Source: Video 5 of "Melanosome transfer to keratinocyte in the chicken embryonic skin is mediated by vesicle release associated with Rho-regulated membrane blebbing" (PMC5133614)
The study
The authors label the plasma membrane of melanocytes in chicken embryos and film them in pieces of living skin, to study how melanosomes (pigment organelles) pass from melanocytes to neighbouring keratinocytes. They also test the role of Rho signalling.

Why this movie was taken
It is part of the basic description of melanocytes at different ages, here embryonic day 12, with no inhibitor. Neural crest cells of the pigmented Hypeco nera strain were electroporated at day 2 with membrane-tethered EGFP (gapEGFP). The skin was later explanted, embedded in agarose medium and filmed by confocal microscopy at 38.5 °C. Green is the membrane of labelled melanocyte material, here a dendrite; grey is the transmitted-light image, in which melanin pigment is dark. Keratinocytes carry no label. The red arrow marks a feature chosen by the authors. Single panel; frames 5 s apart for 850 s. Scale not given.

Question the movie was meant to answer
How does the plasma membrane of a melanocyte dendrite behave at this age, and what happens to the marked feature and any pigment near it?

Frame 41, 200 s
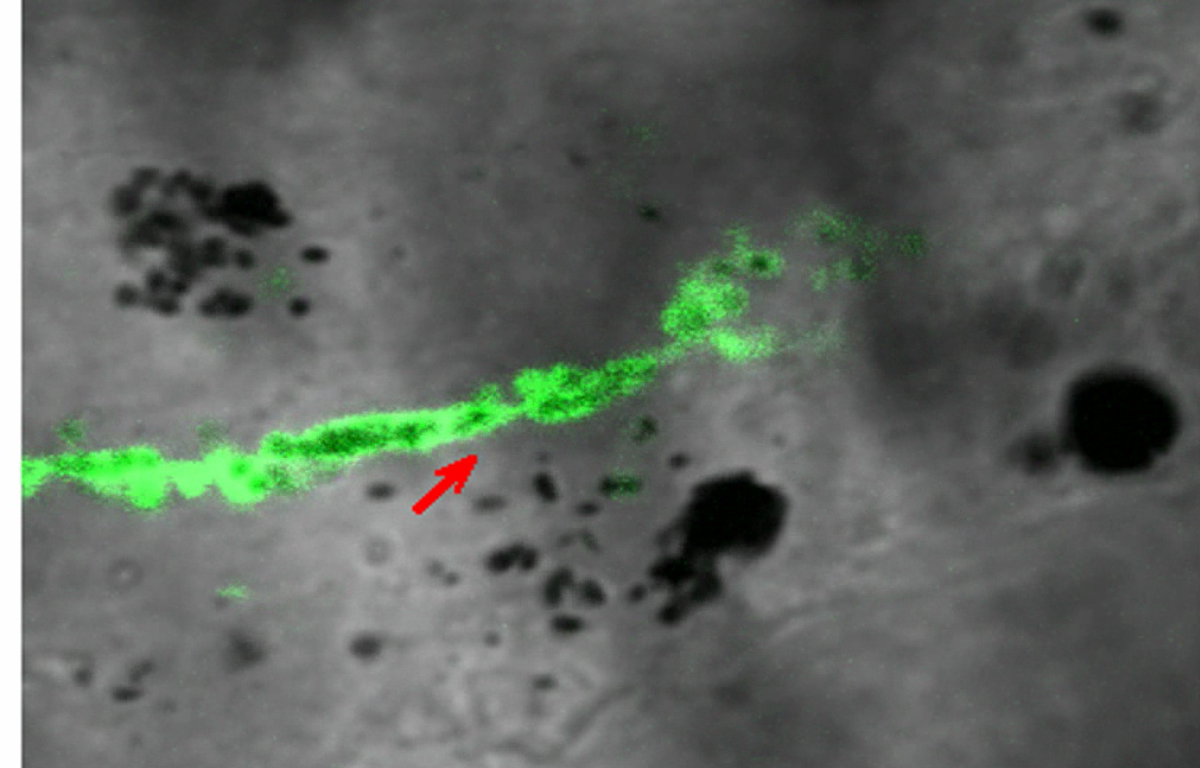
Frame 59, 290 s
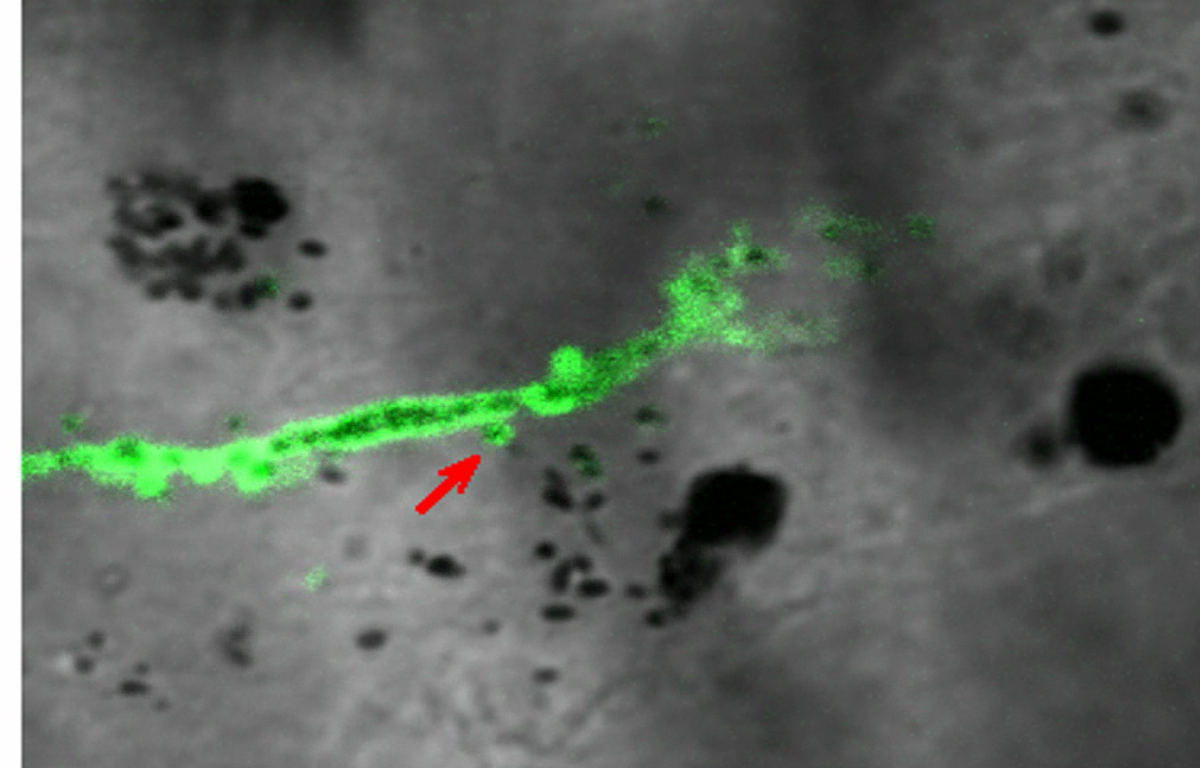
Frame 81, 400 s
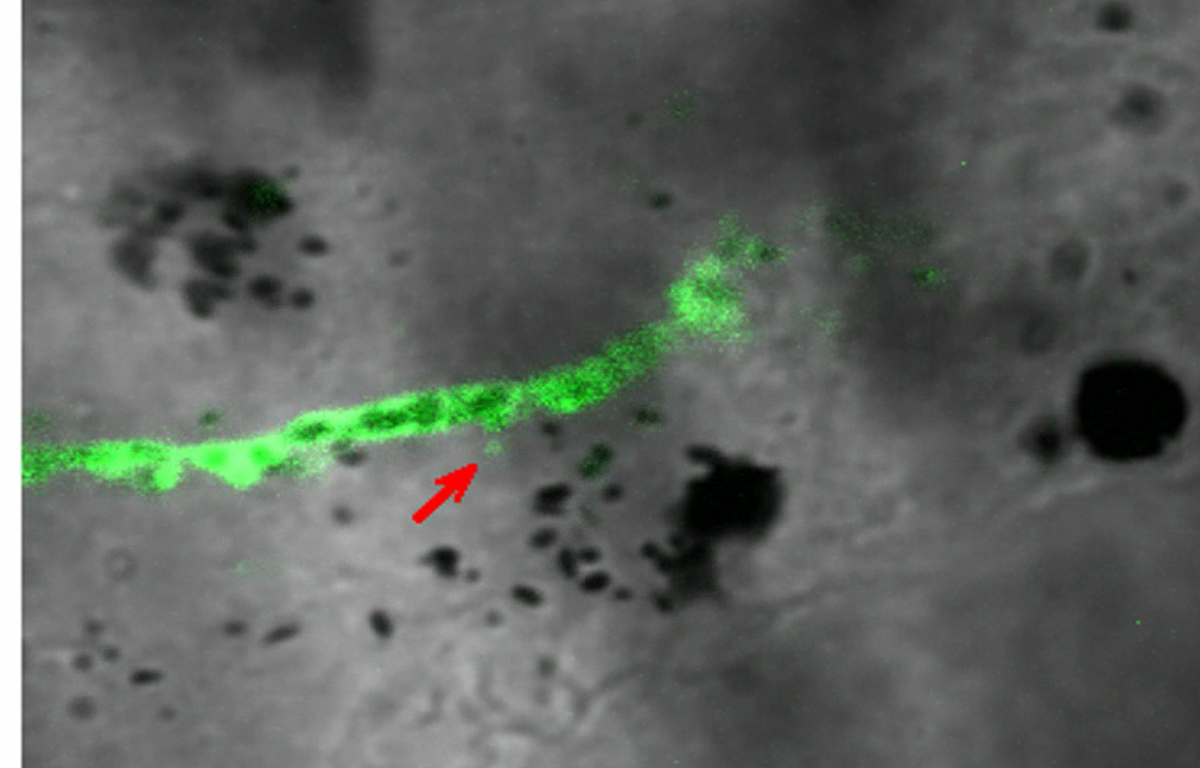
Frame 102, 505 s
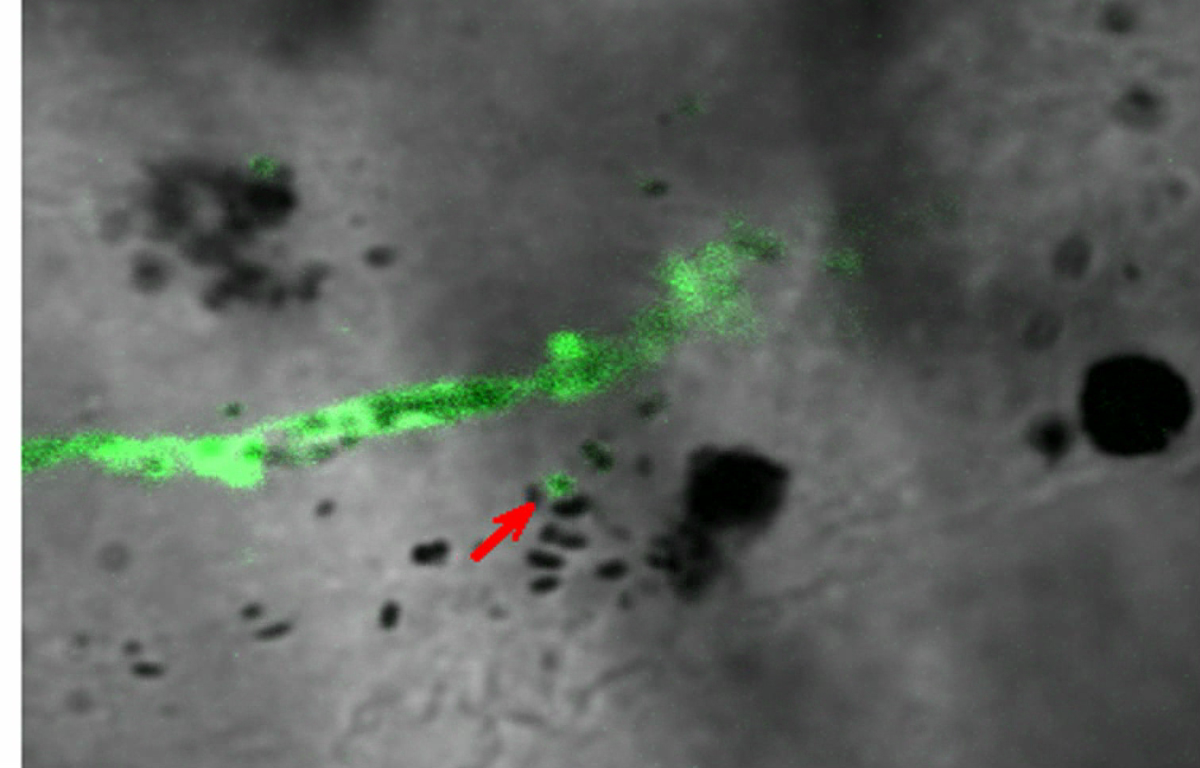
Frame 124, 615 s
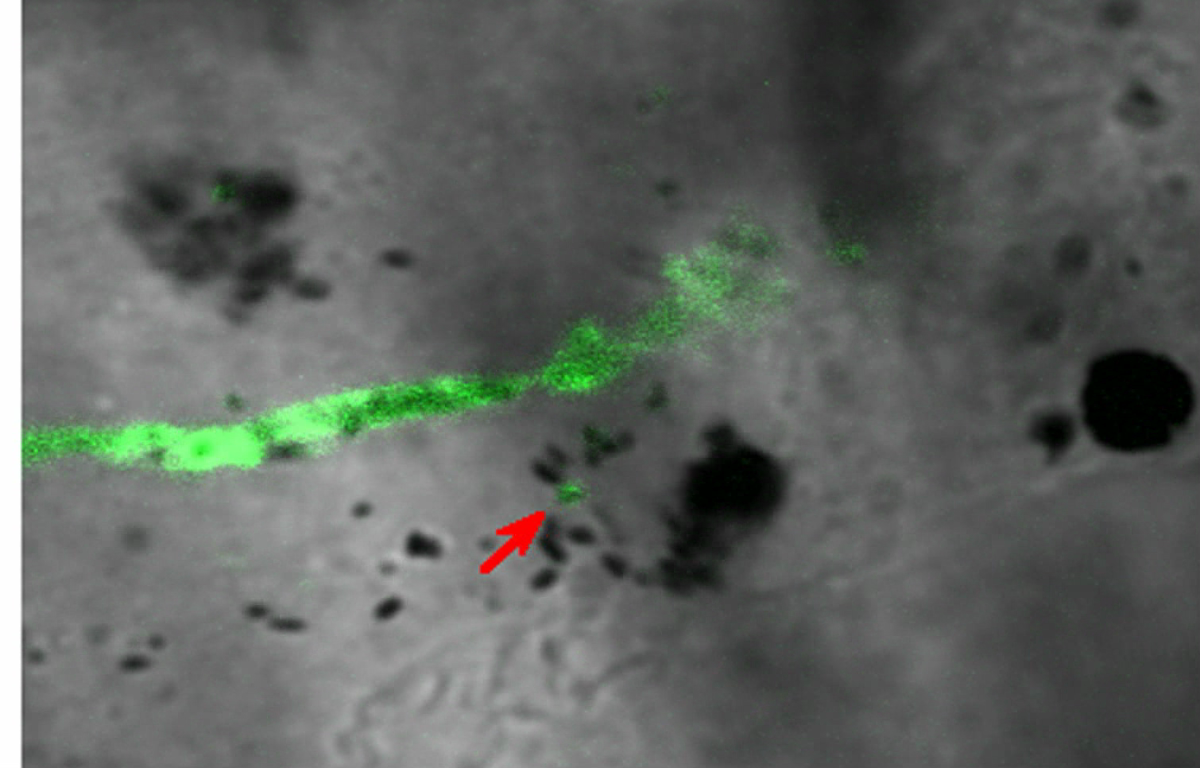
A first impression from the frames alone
The releasing process is a pointed, slanted extension aimed at external pigment, not a round bleb. Seen: after the round bud collapses, a faint speck of label stays below the shaft at 400 s, is joined to it again at 410 s, and by 435 s a tapered process slants toward the external granules. After separation it becomes round. Established: an expanding pressure-driven bleb is normally rounded. Inference: the tip may be held outside, perhaps by the recipient cell, so that release is pulling or nibbling from that side, or the process may be a filopodium-like extension. This would differ from simple pinching of a bleb.

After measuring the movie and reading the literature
Pigment bud empties, then leaves as a spike
In one event in living chick skin, a round bud on a pigment cell lost its dark pigment core, regained one 45 seconds later as it drew out into a tapered process, and then broke free and rounded up; the authors picture the tapered shape but call it a bleb, and nothing in the movie shows whether the receiving cell pulled on it.

What cannot be tested comes first. This is one release in one movie (1 of 1). The recipient membrane and actin are unlabelled, and I did not measure other buds for the same behaviour. The cause of the shape is therefore open.

The shape itself is confirmed. Until 375 s there is a round bud with a dark core. Within one frame it collapses. From 390 to 405 s a small labelled speck remains near the bud's old outer edge; it then draws back by about 0.3-0.45 µm and merges by 420 s. At 425-435 s a tapered process slants down and right (axis ratio 1.7 to 2.5); it is free at 440 s and round by 460-465 s. Drift, repeated frames and a global focus jump do not explain it, though the shape at 440 s is probably motion-blurred.

The transmitted image adds a point the first reader did not report. The core is 75-89% darker than background until 375 s, only 19-41% at 380-420 s, and 69-76% again at 425-435 s, in the base of the process. Three external bodies stay dark meanwhile. The simplest description is one failed loading followed by a successful one. Against it: one control granule paled slightly; the label sum returns almost to its earlier value, as a bud tilting in and out of the plane might also do; and the granule may not be the same one.

Was the tip held by the recipient? The lingering speck and leading point allow it. The speck retracted before the spike appeared to one side, tip steps were irregular (22, 1, 25, 27 px per 5 s), and movement with external granules was inconsistent before release and weak after it. I cannot choose between pulling, a filopodium and pinching by the melanocyte. Aim at external pigment cannot be tested.

The paper prints the decisive frames: Fig 3a shows 425-445 s with a rendered spike, while legend and text call it a bleb. I found no mention of the earlier collapse and core loss. The nearest paper opened, PMC3425493, shows pigment-holding filopodium tips detaching in human co-culture, with partial retraction and renewed contact; pulling by keratinocytes is a named model (PMC10379423). Five other movies, viewed as sampled frames, gave no comparable release.

So the pointed shape is real and already pictured. What is left is one apparent case of a bud that emptied and refilled before release.

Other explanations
(a) Tip held or pulled by the recipient (nibbling). For: speck stays about 20 s at the old outer edge; pointed end leads; later rounding. Against: speck withdrew 6-8 px and merged before the spike appeared about 20 px to the side, close to the first reader's refuting condition; tip steps are irregular (22, 1, 25, 27 px); movement with external granules before release is inconsistent (r -0.75 to 0.52, 11 steps) and afterwards weak (0.01 to 0.52, 35 steps). About 20%.
(b) Filopodium-like extension. For: narrow tip; filopodia occur in other movies. Against: short (about 2 µm or less), about 15 s, granule at the base, no actin label. About 20%; can combine with (a).
(c) Round bud tilting or moving in z. For: plane or projection not stated for this video; label sum recovers; one control paled. Against: controls remain dark and in view while the core vanishes. About 25%.
(d) Motion distortion: fits frame 89; does not fit 87, where the tip moved about 1 px. Under 5% as a full explanation.
(e) Dark core from green overlay. For: green and blue are negatively correlated inside the mask (r about -0.5 to -0.76 in most frames, partly by construction). Against: at 77-78 green excess 98-107 gives only a 28-36% dip, versus 78-87% at 72-76 with 89-111. About 10%.
Estimates overlap.

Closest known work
Nearest opened: PMC3425493 (passages): human melanocyte-keratinocyte co-culture; a melanosome-holding filopodium tip detaches into the keratinocyte, the filopodium partly retracts, reconnects and delivers a second melanosome. Same: detachment of a pigment-holding process and a renewed attempt. Differs: culture, minutes to hours, no bleb stage, different melanosomes. Left as new: one apparent case, in skin tissue, of a bud that empties and refills within about 45 s before release.
PMC5133614 (opened): same event, pictured pointed, described as bleb pinching.
PMC10379423 (opened, passages): review naming the filopodia-cytophagocytosis model, with filopodia pulled and phagocytosed by keratinocytes; this covers the pulling idea.
PMC7461560 (opened, passages): melanosome clusters form at various sites of human melanocyte dendrites in culture.
Not opened, seen in search only: PMC8448080, PMC11257967, PMC10753850.

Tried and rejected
Co-motion with two external granules and the dim labelled body: inconsistent before release; vertical r=0.52 with one granule afterwards, in crowded tracks, not used as proof of engulfment. First segmentation included the shaft edge and its output was cut off; replaced by checks. 'Final acceleration' of the tip: dropped, since steps are 22, 1, 25, 27 px. Aim at external pigment: cannot be tested, granules fill the lower-right side and n=1. Global jump or refocus at release: not found. Not run: the same core measurement on other buds of this movie.

